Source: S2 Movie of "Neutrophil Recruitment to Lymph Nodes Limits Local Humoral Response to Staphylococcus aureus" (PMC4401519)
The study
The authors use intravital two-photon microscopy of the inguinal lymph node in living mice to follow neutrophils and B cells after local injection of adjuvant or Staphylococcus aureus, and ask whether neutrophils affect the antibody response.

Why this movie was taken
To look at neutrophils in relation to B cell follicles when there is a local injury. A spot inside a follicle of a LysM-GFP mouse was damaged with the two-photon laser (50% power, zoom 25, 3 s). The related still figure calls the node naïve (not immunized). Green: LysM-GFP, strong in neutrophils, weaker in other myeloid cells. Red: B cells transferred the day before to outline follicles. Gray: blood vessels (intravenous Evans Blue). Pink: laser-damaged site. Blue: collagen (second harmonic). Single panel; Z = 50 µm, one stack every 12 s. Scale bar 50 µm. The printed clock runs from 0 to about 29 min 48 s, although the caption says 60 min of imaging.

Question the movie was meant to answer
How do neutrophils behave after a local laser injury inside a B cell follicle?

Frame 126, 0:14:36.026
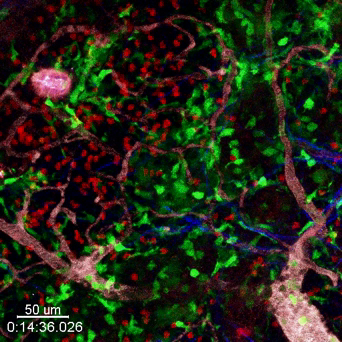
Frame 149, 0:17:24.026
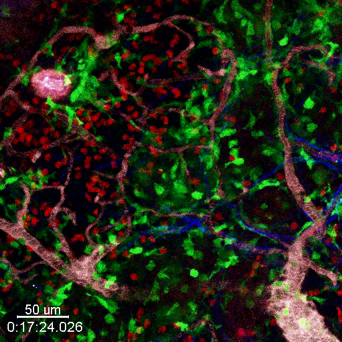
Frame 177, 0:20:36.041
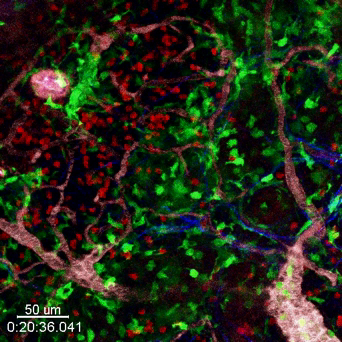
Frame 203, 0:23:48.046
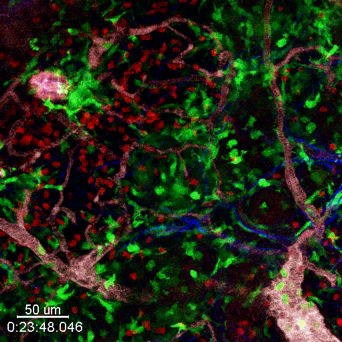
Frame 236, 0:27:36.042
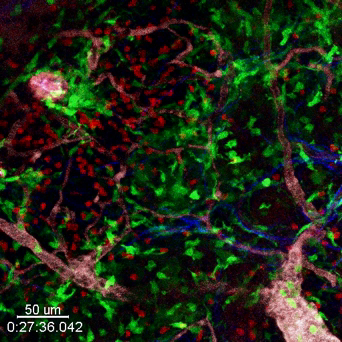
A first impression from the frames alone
Much of the swarm may first form as a plug inside the venule, which empties into the follicle as plasma returns. Seen: between about 15 and 21 min the LysM-GFP column is nearly collinear with the venule, starts at a blunt end of Evans Blue, and at its upper end has a width similar to that dye-filled stump. When the column shortens at about 22–24 min, Evans Blue advances into the vacated course. By 25–30 min the dye reaches the winding side capillary, and the GFP mass sits between vessel and wound. Inference: GFP and plasma occupying complementary parts of one tube suggest that packed neutrophils filled the lumen and then left it at the wound-facing end. My notes favoured a column already mostly in the follicle, partly because it became much wider than the terminal branch. Focus drift, or cells lying over the vessel, could also produce this pattern.

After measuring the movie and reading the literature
Neutrophils and lost plasma in a wound-side venule
In one vein beside a laser wound in a mouse lymph node, crawling neutrophils took the place of the dyed plasma while the vein also seemed to narrow, but most of the swarm was already outside before the plasma came back.

This is one venule in one movie. The deciding tests (cross-sections, a vessel-wall label, flow, tracking of cells out of the column) cannot be run on a projection, so lumen and exit are inferred.

A small venule ends near the laser wound. The first reader saw a green column replace its plasma between 15 and 21 min and proposed that much of the swarm forms as a plug inside, then empties out. I removed repeated frames, corrected lateral drift and plotted dye and GFP along the vessel.

The exchange is real here: the signals are anticorrelated (-0.55), against -0.25 to +0.49 in four control vessels. GFP does not hide dye; in the large vein, dye under GFP keeps 75–83% of its signal.

The first loss is earlier than the reader's window. From about 1 to 5 min neutrophils move along the dye-filled tube. At 5.4–7.6 min dye disappears, while a stub stays beyond the green stretch and distant vessels are stable. In the side capillary, dye fell during both of two green visits, the first by a cell moulded to its curve. This supports neutrophils in the lumen.

A pure plug is not supported. Dye loss matched the arrival of green within 0.4 min at only 4 of 10 positions; at s 44–60 dye fell almost together, after green had arrived. Dye fell also in GFP-poor parts of the tube, 67 to 28. The green file is about 7 µm wide against an original 11–13 µm, and cells line the outer wall. Narrowing took part, and may be the main cause.

The 15–21 min column opens at a depth step, and only its upper end has tube width. The return of dye at 21.5–24 min is better supported: the dye tip advances about 15 µm as green retreats, with no comparable step. Its link to the side capillary follows another change at about 26.5 min and is insecure.

The storage claim fails in its strong form. The corridor held at most 21% of local GFP area. The wound-side mass was already large at 16 min and gained 9% while the corridor lost about half; it rose further by 28.8 min, partly after the later step. Area cannot count throughput.

The source reports exit from nearby HEVs but, in what I read, no blockage; S1F shows dye-filled vessels beside another swarm. A crowded, wider venule in S1 keeps its dye, and S3 gave +0.37. The nearest other paper opened, PMC6881817, shows neutrophils in HEVs and later swarms, without dye loss in the passages read. What remains new is modest: temporary plasma loss in one venule feeding a swarm.

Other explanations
1. Vessel narrowing or collapse, neutrophils mostly around it. For: simultaneous dye fall at s 44–60, loss in GFP-poor pixels, shrinking dye width, green streaks on the outer wall. Against: dye left beyond the green stretch, cell shaped by the side capillary, s 60–72 timing. About 35% as the main cause; it also fits the wide 15–21 min column.

2. Depth drift. For: steps at 13.6–14.8 and about 26.5 min. Against: the 5.4–7.6 min loss and 21.5–24 min return fall outside them. About 10% for the whole pattern; likely for the sharp onset of the 15 min column.

3. Green cells hiding an open, dye-filled vessel. Against: dye remains at 75–83% under GFP in the large vein. Under 5%.

4. Clot or laser damage to the vessel, with neutrophils drawn to it. Not testable: no platelet or fibrin label.

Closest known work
Nearest paper opened besides the source: PMC6881817 (passages only). Same: two-photon imaging of neutrophils inside lymph node HEVs, exit hotspots, movement along vessels and capillaries, later swarms. Differs: influenza vaccine, no laser wound; passages read report no dye loss or narrowing.
PMC4401519 (source; passages, Fig 1, S1 read): same entry from HEVs into the swarm; no blockage reported in what I read.
Not opened, search abstracts only: PMC7220926 (neutrophils in capillary networks heading to injury, the first raising hydraulic resistance), PMC11710454 (neutrophils stall brain capillaries), PMC10503216 (ICAM2, diapedesis hotspots and crawling against flow).
Left as new: temporary loss of plasma in one lymph node venule as neutrophils pass toward a wound swarm.

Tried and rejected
Repeated frames removed and lateral drift (up to about 4 px) corrected. GFP hiding dye rejected. Depth shift tested with distant vessels: real at 13.6–14.8 and about 26.5 min; rejected for the early loss, unlikely for the 22–24 min return. My first version called the blocking episodic and the front ordered; withdrawn, since the second loss overlaps a depth step and timing matched at only 4 of 10 positions. The S3 kymograph gave +0.37, against expectation. Tests that could not be run: cross-sections, endothelial label, flow, cell tracking from column to cluster.

